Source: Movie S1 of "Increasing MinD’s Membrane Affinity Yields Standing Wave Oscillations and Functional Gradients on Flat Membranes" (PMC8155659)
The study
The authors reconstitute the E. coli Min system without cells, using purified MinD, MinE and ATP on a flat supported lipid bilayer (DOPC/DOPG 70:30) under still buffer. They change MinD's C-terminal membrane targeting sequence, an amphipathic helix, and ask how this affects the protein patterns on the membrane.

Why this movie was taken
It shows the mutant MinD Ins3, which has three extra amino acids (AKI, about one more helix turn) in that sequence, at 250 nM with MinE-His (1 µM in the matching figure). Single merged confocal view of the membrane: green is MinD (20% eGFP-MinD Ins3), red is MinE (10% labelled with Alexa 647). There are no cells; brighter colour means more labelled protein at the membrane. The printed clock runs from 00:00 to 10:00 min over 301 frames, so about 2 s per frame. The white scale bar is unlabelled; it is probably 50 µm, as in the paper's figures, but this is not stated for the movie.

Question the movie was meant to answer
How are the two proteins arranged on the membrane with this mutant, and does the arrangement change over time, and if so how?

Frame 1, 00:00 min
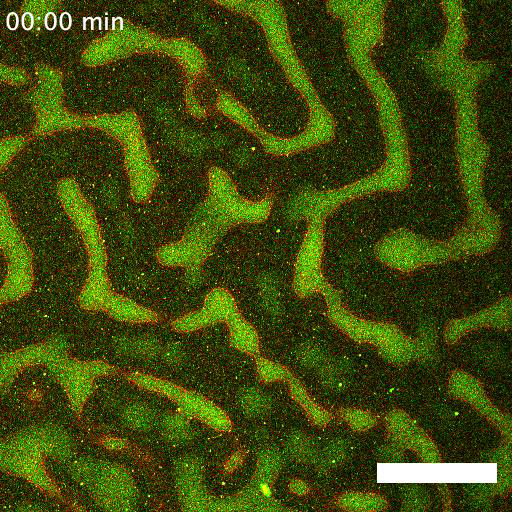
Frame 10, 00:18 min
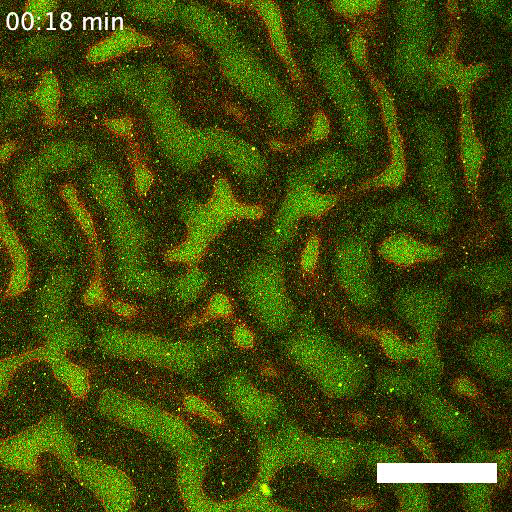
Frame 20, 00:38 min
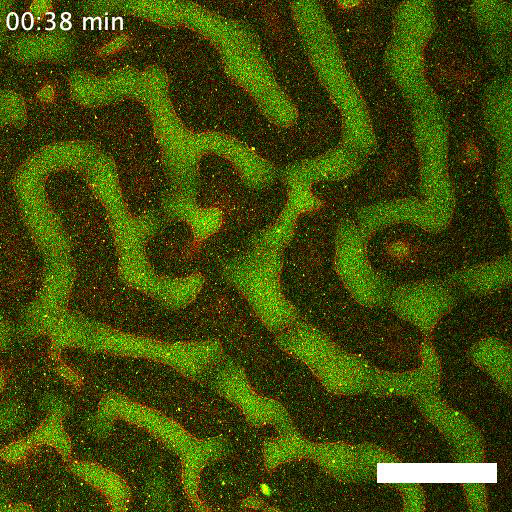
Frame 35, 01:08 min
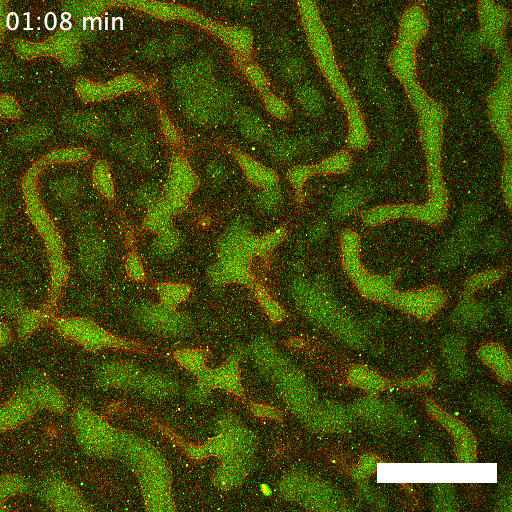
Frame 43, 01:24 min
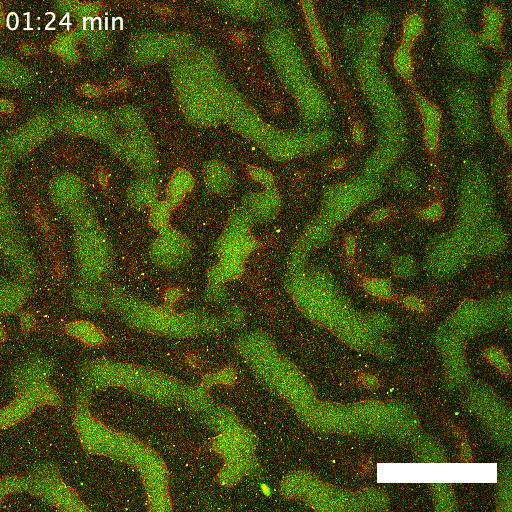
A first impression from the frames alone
MinD and MinE-rimmed bands exchange with the gaps between them in place, as a standing-wave-like oscillation rather than a travelling wave. Seen: bands at 00:00 erode from both borders, rimless MinD rises mid-gap at 00:18, the pattern is nearly inverted at 00:38, and many bands are back near their first positions at 02:02. The exchange then continues to 10:00 with a full cycle near 2 min. Established: wild-type Min proteins on flat bilayers typically form travelling waves with a single leading edge and a MinE-rich rear. Inference: MinE release from both borders plus a refractory trace pushes rebinding to mid-gap. The longer helix may favour this, but no wild-type control is in the movie.

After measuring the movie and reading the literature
Mutant MinD bands swap places with their gaps
On a flat membrane, bands of a stickier MinD mutant shrink from both edges while new bands appear in the middle of the gaps, so bands and gaps swap about every minute; this standing-wave oscillation is the headline result of the paper itself.

Two things cannot be tested here: there is no wild-type movie, and protein in solution is not measured. The cause of the pattern therefore rests on the paper's figures and on inference.

The observation itself is real, and it is the paper's main result. In this cell-free film, bands of MinD Ins3 thin from both borders while MinD appears in the middle of neighbouring gaps. Correlation with the first frame falls to -0.39 at 00:56 and recovers to +0.72 at 02:00, and the period is about 126 s. Both edges retreat in 84% of 1857 shrinking profiles; only 3% of all 2561 profiles move as a travelling band would. New patches start deeper than the median gap pixel in 378 of 388 cases, against 66% for random placement. A local Fourier index puts 268 of 375 windows near standing and 28 near travelling. So the pattern is mostly, not purely, a standing wave. The orange rim marks where MinD has fallen and MinE, lagging by 10 s, has not; MinE does not peak at the border.

Of three other movies of the same mutant, the His-MinE and cargo movies repeat this clearly. The dynamic zone of the mixed movie oscillates but is less cleanly standing, with 278 of 515 windows below 0.33 and 76 above 0.67.

The interpretation is partly supported. In the figures, wild-type at 0.25 µM makes no pattern and at 0.5 µM makes travelling waves. At 0.25 µM the mutant covers the membrane more and attaches faster, but its release is not visibly slower there. A two-helix MinD also gives standing waves, at 0.6 µM. Yet Ins3 makes other patterns at other concentrations, so affinity alone is not sufficient. The refractory trace stays unproven: rebirth comes about half a period after vacating in three movies, which any two-phase oscillation would show. The authors favour depletion of MinD from solution, consistent with Brauns et al. but untested.

The title, Movie S1 caption and Figs 3 and 4a describe and plot this exchange, apparently for this very field. Takada et al. later cite it. Bands also fragment, from 30 to 66 components, but not in the His-MinE movie (44 to 41), while falling green signal leaves bleaching open. Only counts are added to the paper.

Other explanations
1. The reader's account: MinE released at both borders plus a refractory trace sends rebinding to mid-gap (about 35% as a separate cause; cannot be separated). For: retreat at both borders and mid-gap births. Against: birth follows vacating by a median 33, 20 and 13 frames for periods of 63, 46 and 27 frames (0.52, 0.43, 0.48 of a period), as any two-phase oscillation would give. So the 40 s without refilling in a check is not independent evidence. MinE released into solution is not seen.
2. Travelling waves as the main pattern (below 5%). For: 28 of 375 windows above 0.67, slanted stretches. Against: only 3% of 2561 profiles move as a travelling band.
3. Random-phase mixture (below 10% in the main movie). Its control index is 0.43 against 0.19. The mixed movie's 0.30 is closer to it.
4. Focus, drift or splicing artefact (below 1%): fixed bright specks stay in place and no frames repeat.

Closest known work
PMC8155659 (opened, read whole): the same movie and the same claim; only my counts are added.
PMC9177070 (passages opened): Takada et al. 2022, nearest outside paper; cites this mutant as giving standing waves on a planar membrane and argues that the balance of MinD binding and dissociation selects the mode. It uses artificial cells and finds that stronger MinE inhibition and faster dissociation favour standing waves, which does not simply match a stickier MinD.
PMC8175580 (passages opened): Brauns et al. 2021, "standing wave chaos" in low flat chambers through lateral mass transport; chamber height is changed, not MinD.
PMC5473585 (title and abstract only): MinE targeting-sequence mutants change flat patterns.
Left as new: numbers only, no new phenomenon.

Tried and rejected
Cargo movie: the first lag search returned 54 frames (two cycles) and a wrong-band index of 0.45; corrected to 27 frames and 0.09. Mixed movie: whole-field index 0.43 and autocorrelation include stationary domains; redone on the dynamic zone, giving 0.30. The all-wavevector index of the main movie is higher, 0.34, because it includes weak modes and noise. Raw birth depth was replaced by comparison with a size-matched null. A delay scaling with period, offered in my first report as a possible novelty, is dropped as it is simply about half a period. The 0-6 px row of the refilling table is front motion or jitter. The burst-pattern paper was not found.

